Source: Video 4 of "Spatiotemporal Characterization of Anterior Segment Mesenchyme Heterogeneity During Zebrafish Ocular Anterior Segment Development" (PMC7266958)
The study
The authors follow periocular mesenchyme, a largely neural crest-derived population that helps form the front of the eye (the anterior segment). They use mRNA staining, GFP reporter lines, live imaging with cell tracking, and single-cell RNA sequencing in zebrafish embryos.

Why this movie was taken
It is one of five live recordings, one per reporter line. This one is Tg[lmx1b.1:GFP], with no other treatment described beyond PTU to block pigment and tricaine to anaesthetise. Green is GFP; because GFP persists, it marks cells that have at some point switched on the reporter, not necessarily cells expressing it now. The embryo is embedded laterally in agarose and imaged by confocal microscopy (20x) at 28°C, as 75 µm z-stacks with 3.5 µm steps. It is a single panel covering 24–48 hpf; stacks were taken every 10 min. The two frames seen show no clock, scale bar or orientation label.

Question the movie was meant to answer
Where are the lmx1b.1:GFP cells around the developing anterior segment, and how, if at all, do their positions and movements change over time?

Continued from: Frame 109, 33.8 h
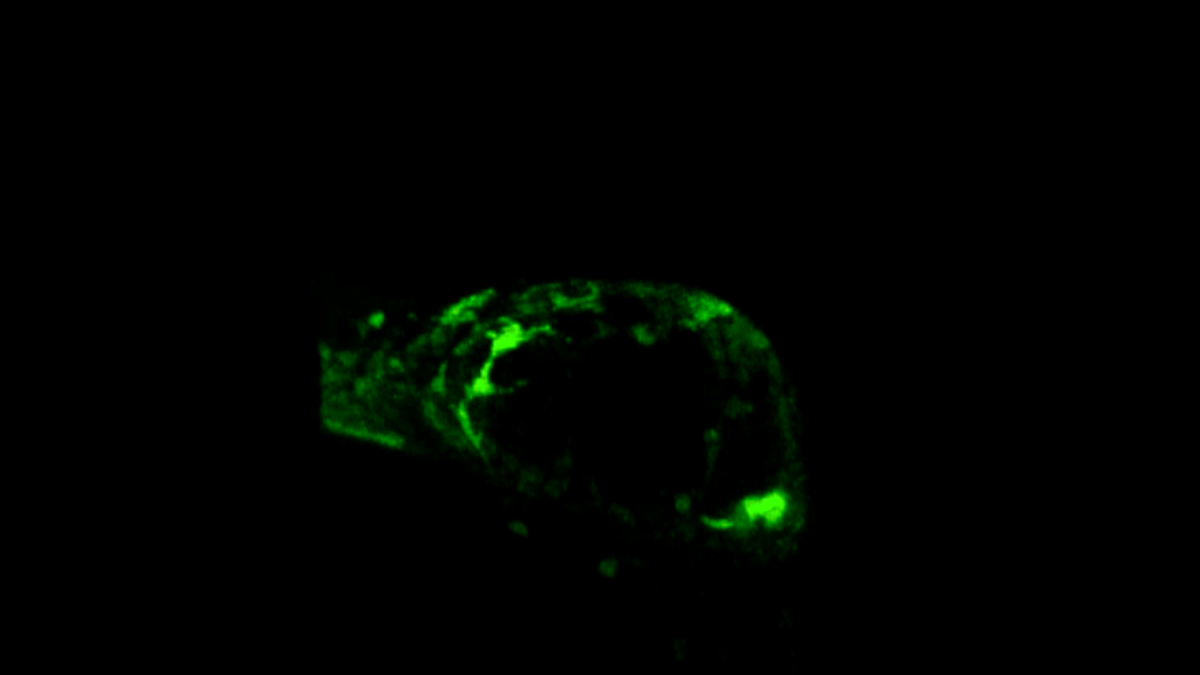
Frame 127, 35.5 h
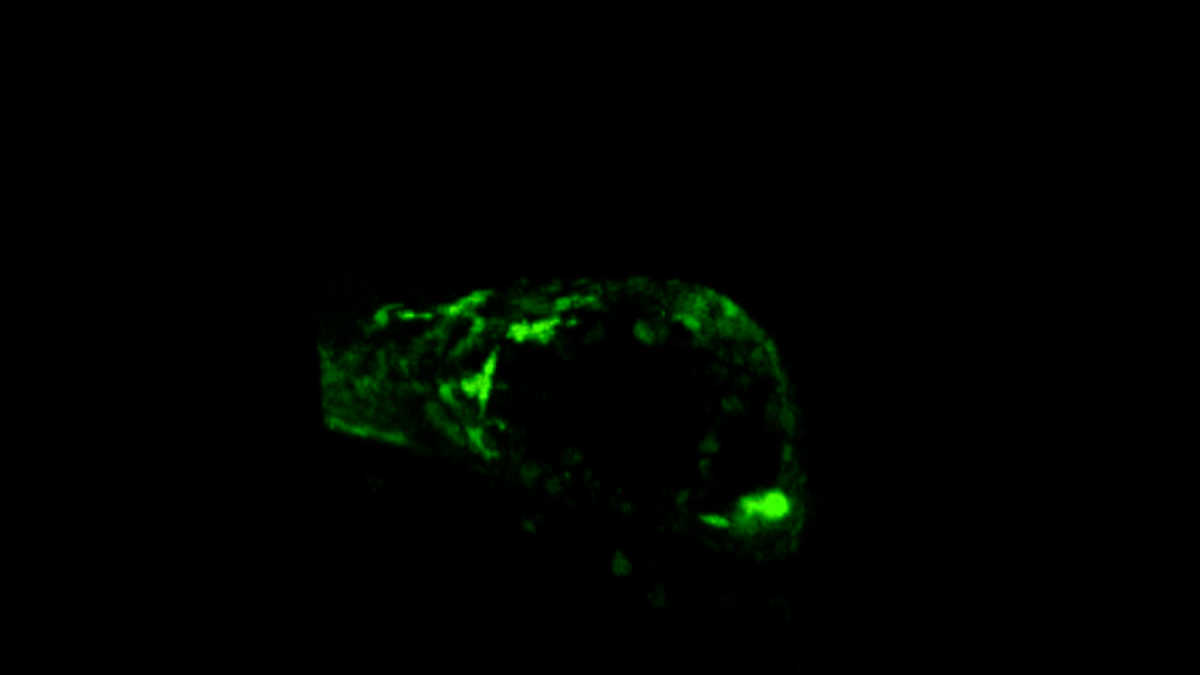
The bright mesenchymal cells that met at the eye margin part again, so their contact, if real, was temporary. By 34.4 h the arm between them thins and the returned cell forks at its far end. By 34.9 h the arm's place holds a wedge-shaped body, cleanly separated from the bipolar cell. By 35.5 h the wedge has joined or overlaps the returned cell, while the bipolar cell loses a brief inward branch and lies compact along the rim. The wedge is probably a third cell that was overlapped, although division of the bipolar cell in an unsampled gap is possible. Separation after meeting fits contact-triggered retraction, known in other neural crest.

The returned cell's inward thread mostly disappears, consistent with tail withdrawal. The spindle becomes dumbbell-shaped, then its two ends separate, so it may also have been two cells.

At the network's outer edge, a rounded cell gains a beaded process toward its neighbours. The two travelling cells advance modestly. The compact mass stays anchored, but its arm now looks detached and may be a separate cell.

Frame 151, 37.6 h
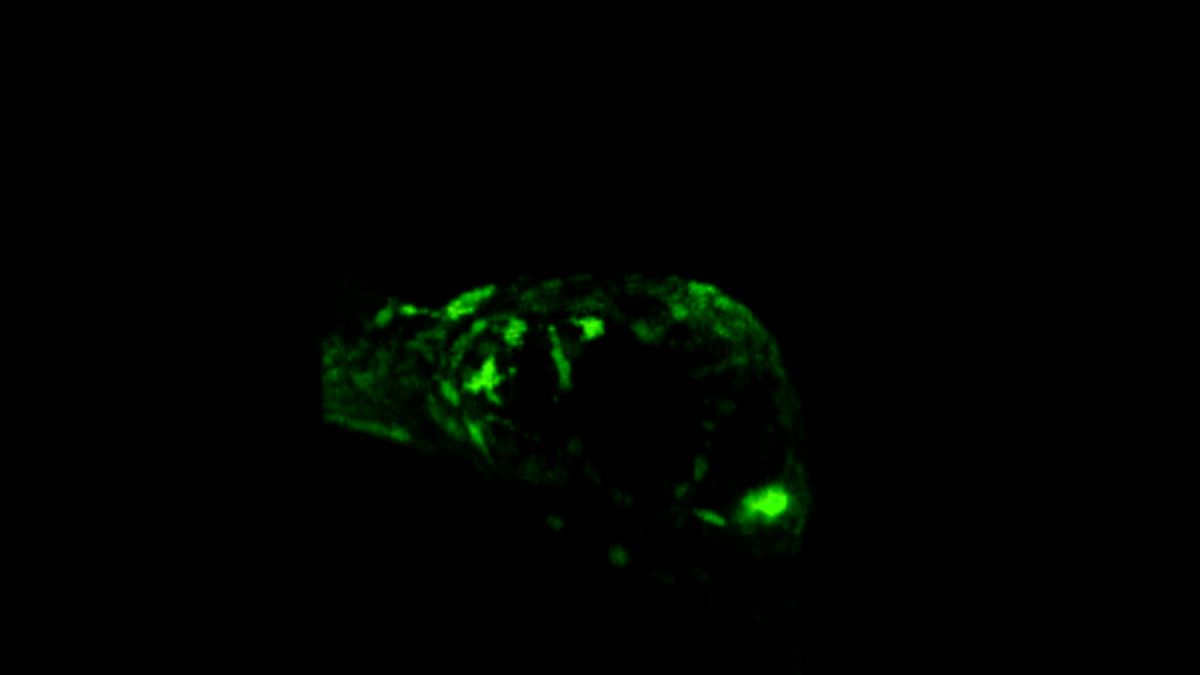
The bright mesenchymal cells on the eye margin separate further, and one cell appears to move inward over the eye. What looked like the compact bipolar cell stretches along the margin by 36.0 h, with a fine process dropping from its middle. By 36.5 h it has resolved into two compact bodies moved apart along the margin, with a thin inward strand between them. The strand then thickens, and by 37.6 h it has detached from the rim, with its broader end leading. This fits actin-driven extension followed by the cell body moving in and the rear releasing, although an earlier inward move reversed, so settlement is unproven. Three cells had probably overlapped here, so my single bipolar cell was too low a count; no rounding points to division.

The returned cell and the wedge it met contract into one triangle, then sprout several points without travelling, so they are exploring.

Outside the ring, the follower now closes on its almost stalled leader, so their speeds vary independently. The compact mass stays anchored, and the small rod beside it remains separate, supporting a distinct cell.

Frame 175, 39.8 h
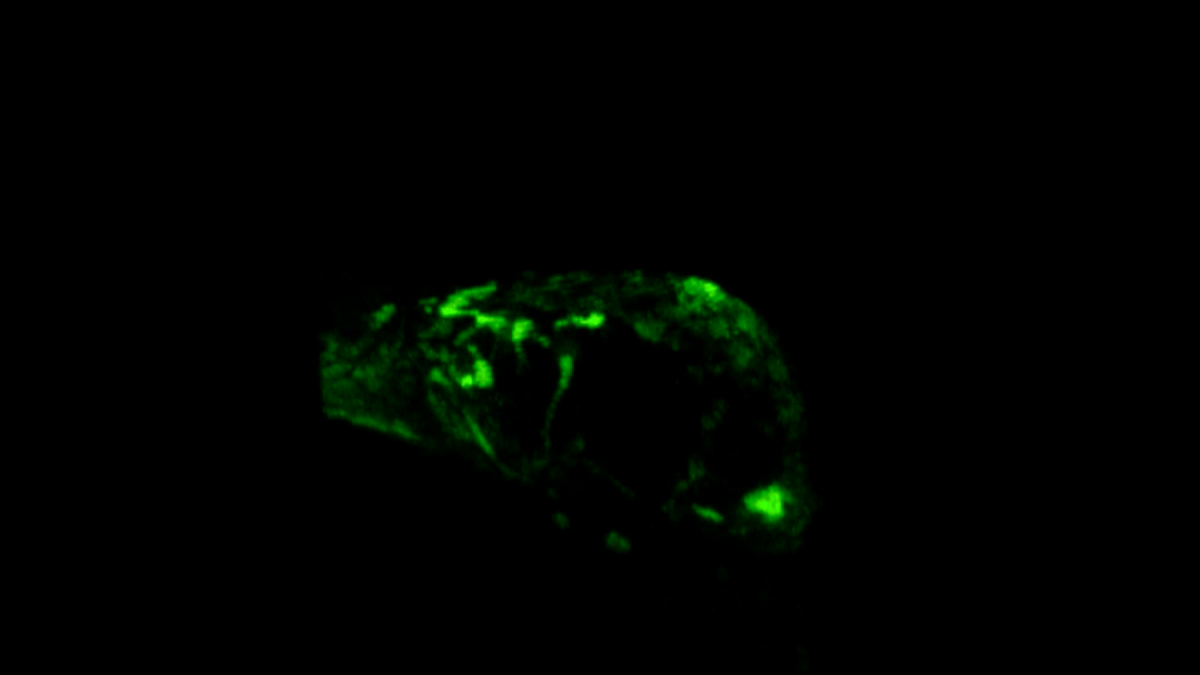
The mesenchymal cell over the eye continues its inward excursion, but mainly by extending a process, and it follows the edge of a round, GFP-free disc that labelled cells now outline. The disc is probably the lens or the opening over it: a similar clear, rounded centre stays unlabelled in the Foxd3 and Sox10 recordings. The cell is a spindle by 38.2 h, sends a narrow process along the disc with a swollen tip, and by 39.8 h has a long, beaded filament reaching almost to the ventral margin, while its body advances only a little. The thread back to the rim reappears and meets an arm from the neighbouring cell by 39.3 h, then disappears, so my earlier rear release was premature. Actin-driven extension followed by retraction, perhaps contact-triggered, is probable.

The star-shaped cell reaches inward toward the spindle nearby, then withdraws and shows two adjoining bodies, probably overlapping cells, though division is possible. That spindle briefly arcs a fine process over the eye, loses it, and lengthens along the margin. Other bright cells elongate into a chain along the inner border of the labelled band, above the disc.

Outside the ring, the leader shifts toward the eye, while its follower barely moves. The compact mass stays anchored but loses about a quarter of its GFP signal as the dorsal and rostral band brightens, so uniform bleaching cannot be the whole explanation.

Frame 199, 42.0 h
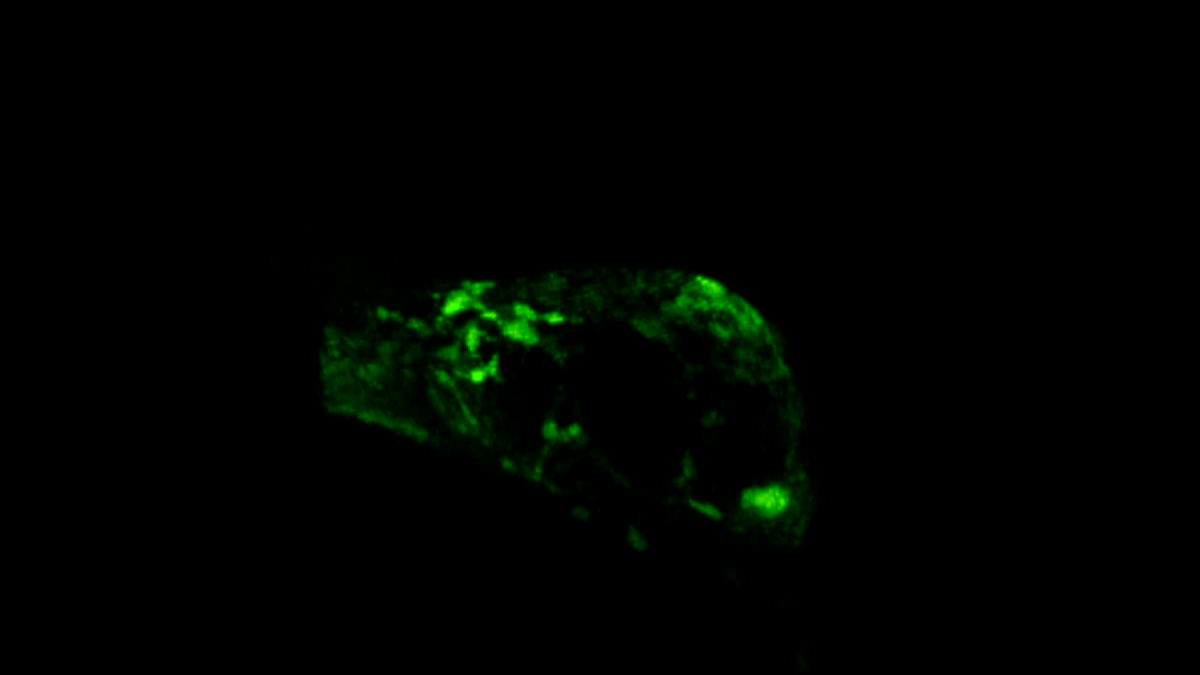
The mesenchymal cell over the eye now appears to carry its body along the caudal edge of the clear disc toward the ventral margin, the longest translocation so far. Its filament thickens and by 40.9 h meets labelled tissue at the ventral margin, while the body stays near its starting rim through the view at 41.5 h. By 42.0 h the old site is nearly empty and a body lies most of the way along the former filament, with a short process still reaching that margin. The cell skirts the probable lens instead of covering it. A long wait and then a quick jump suggest the tip anchored first, then actomyosin contraction pulled the body forward, so the process at 39.8 h was probably a path for the body. A faint cell already sat where a second lobe now lies, so contact is likelier than division, and part of the new body could belong to that other cell.

Near the starting rim, the two adjoining bodies separate by 40.9 h, one sprouting forked processes, while a neighbouring rim cell loses its inward process and broadens. Outside the ring, the follower resumes travelling along with its leader. The compact mass stays anchored and continues to dim.

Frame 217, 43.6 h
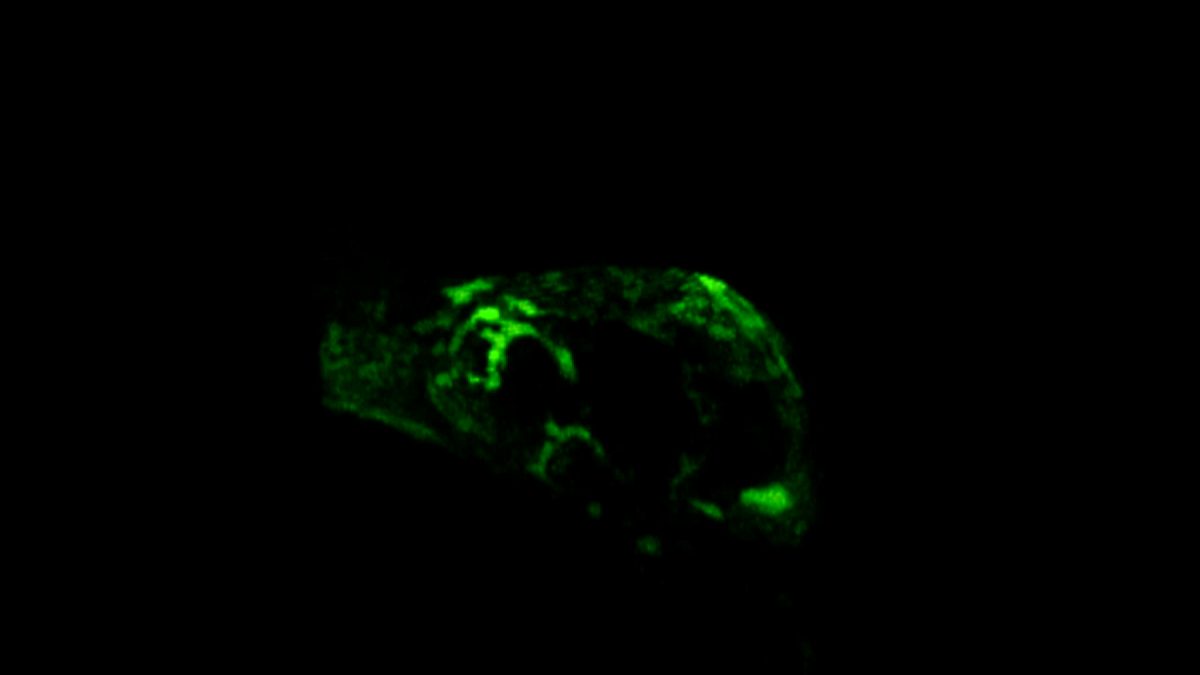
The reporter-positive mesenchyme extends over the eye from the starting rim, this time along curved paths. The broad rim cell sends out a thin process with a swollen tip by 42.5 h. The tip becomes club-shaped by 43.1 h, and by 43.6 h it is an elongated body joined to the rim by a smooth arc as the rim body narrows. This fits actin-driven extension with cell contents following, although a faint patch already there could be a second cell. The bright cell to one side reaches toward the rim cell; a fine strand links them by 43.1 h, then thickens as the bulk shifts into it. Together these cells curve around a small GFP-negative patch on the caudal side of the eye, and the club-shaped body lies between that patch and the larger clear disc. The disc edge, probably the lens border, may guide this arm.

At the ventral margin, the two lobes join into a bar. A forked cell on that margin reaches up to them, and the signals form an arch by 43.6 h. The translocated body therefore stays near the disc for now, but the earlier marginal process may partly belong to this other cell.

Outside the ring, both cells keep travelling. The compact mass stays anchored.

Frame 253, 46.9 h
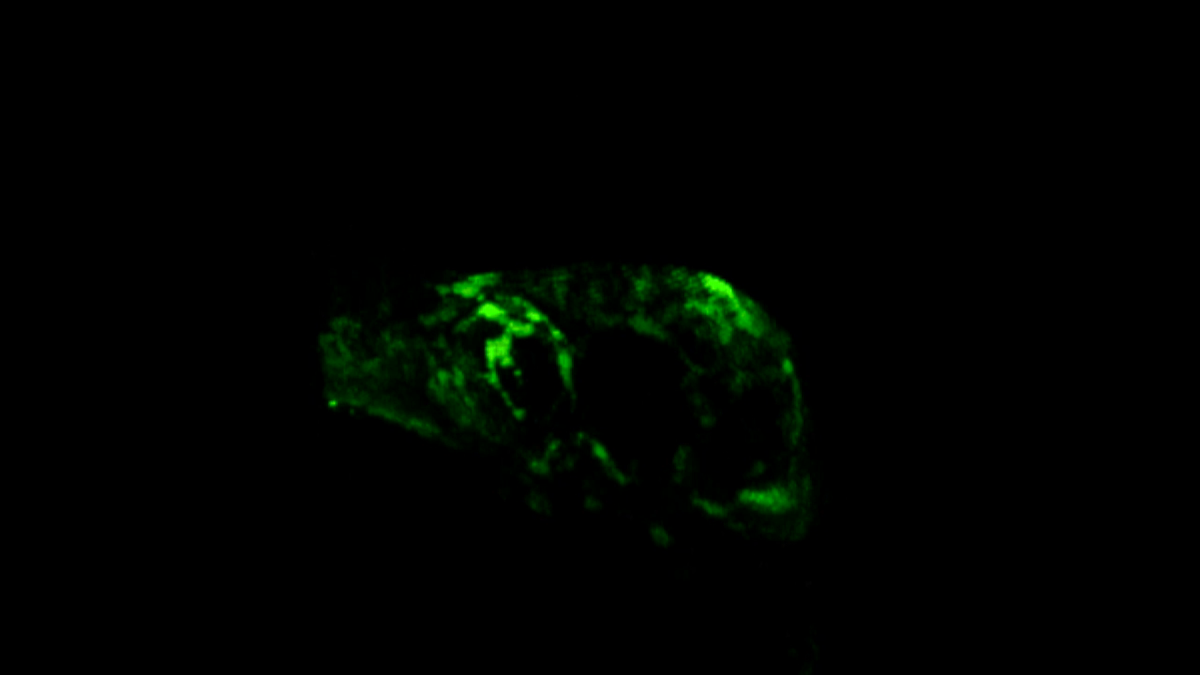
The mesenchyme is extending along both sides of a small GFP-negative oval on the caudal side of the eye, with the arms advancing as processes more than whole bodies. This oval is not the probable lens, which is the larger clear disc beside it; it is more likely uncovered retina. The bright cell separates from the rim bar by 44.7 h, then from 45.3 h sends out a thin process that lengthens steadily and ends in a swollen tip by 46.9 h. Its second prong shrinks to isolated specks, suggesting one protrusion was kept and the other withdrawn, probably by local actin growth and contraction.

On the disc side, the club-shaped body loses its link to the rim bar by 44.7 h and instead lines up with an outer rim strand, which favours a separate cell over the contents-transfer I proposed. It then tapers farther along the disc edge.

At the ventral margin, the arch thins and opens at its apex by 46.9 h. One part slides away as a spindle, following the lower disc edge, while the forked part stays, so these are probably two cells parting after contact. Outside the ring, the leader advances while its follower barely moves, and a third rounded body appears behind them from 45.8 h. The compact mass stays anchored but loses more than half of its GFP signal, through lower reporter output, dilution or a shift in depth.

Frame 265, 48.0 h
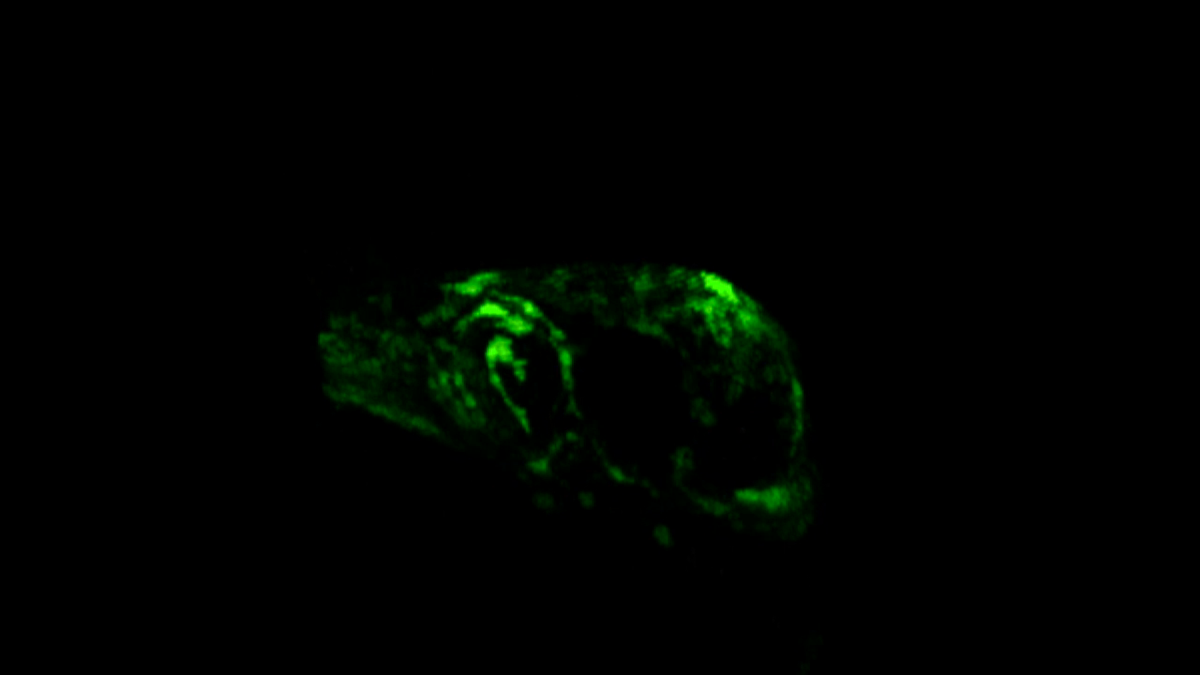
The mesenchyme ends the recording with cells still reshaping along curved borders. The bright cell breaks its neck to the rim bar by 47.5 h, and its long process loses the swollen tip, thickens and then lengthens by 48.0 h. Cytoplasm is probably moving into the arm, although the main body stays behind. Its second prong regrows from the specks, so the withdrawal I proposed was not lasting.

Across the small caudal oval, the tapered arm along the disc edge ends in a small hook and then a fork, consistent with actin-driven probing.

At the ventral margin, the departing spindle moves its body farther along the lower disc edge with a thinning thread behind, as if retracting a tail. This supports its separation from the forked cell, which stays put. On the outer margin opposite the loose network, a cell's bulk also shifts along its thin strand.

Outside the ring, the two travelling cells barely move, and the compact mass remains in place but is now faint. By 48.0 h, labelled tissue forms a broad dorsal and rostral band around the clear disc, with looser cells on its caudal and ventral sides. The disc itself stays free of label. In other work, corneal endothelial cells first appear on top of the lens only around 60–72 hpf (PMC7323998), so an uncovered lens fits this stage.

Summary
The periocular mesenchyme, largely neural crest-derived, supplies cells to the front of the eye. Here its lmx1b.1:GFP cells begin as a broken ring and end as a broad, uneven frame around a clear central disc, probably the lens. At 24.0 h a loose network, probably caudal, faces compact masses, probably rostral and ventral. From 25.6 h the dorsal and rostral rim fills and then widens, its rostral part from about 23 to 56 pixels by 48.0 h. Its inner edge hardly moves, so labelled tissue fills the space as the outer margin moves away, through eye growth, cell spreading, GFP accumulation or tilt. Meanwhile cells beside the network extend processes, move their bodies and often turn back: one inward excursion near 31 h ends at the rim by 33.8 h. Repeated meetings and partings suggest contact-triggered retraction, but true contact is unresolved. From 36.5 to 42.0 h one cell probably travels along the caudal edge of the disc, its body following a long process. From 43.6 h other processes follow the same edge and curve round a smaller GFP-negative gap. Actin protrusion and actomyosin contraction probably drive these movements. The brightest mass stays in place but dims about sevenfold between 28.4 and 48.0 h.

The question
The movie answers this partly. Labelled cells lie around the eye margin, in the network and in a compact mass at first (24.0 h); later they also occupy a wide band between the dorsal and rostral margin and the disc (39.8 to 48.0 h), while network and mass fade. Because the band brightens as they dim, uniform bleaching cannot explain the shift. Cells beside the network reshape and make reversible excursions (32.2 h), one probably moves along the disc edge (39.8 to 42.0 h), and later processes follow curved paths (48.0 h). I saw no coordinated inward wave and no labelled cells settling over the disc. Orientation is inferred from companion recordings; absolute speed and net flux remain unresolved, because scale is missing, views change only about every 33 minutes, the eye drifts and overlapping cells blur identities. Persistent GFP prevents reading current lmx1b.1 activity from brightness.

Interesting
First, a process extends along the disc edge to the ventral margin while its body waits, then the body appears far along it (39.8–42.0 h). The tip may anchor before contraction pulls the body along. Confidence is moderate, since another cell could be involved. Sparse membrane and nuclear labels, faster imaging and local myosin inhibition would test this.

Second, rounded cells outside the ring travel the same way at independently varying speeds (26.7–43.6 h), then slow, unlike the branching rim cells. They could be another lineage, such as macrophages, or a distinct mesenchymal state. Confidence is high in movement beyond drift, low in identity. Neural crest lineage tracing and a macrophage reporter would separate these.

Third, the clear disc stays unlabelled while cells line its edge (38.2–48.0 h), as in the Foxd3 and Sox10 recordings. In other work, lens removal or blocking TGFβ signalling disrupts the anterior segment in zebrafish (PMC7323998), so the lens could organise these paths. Confidence is moderate for the border, low for the cue. Labelling lens, retina and basement membrane, then removing the lens or disrupting laminin, would test it.

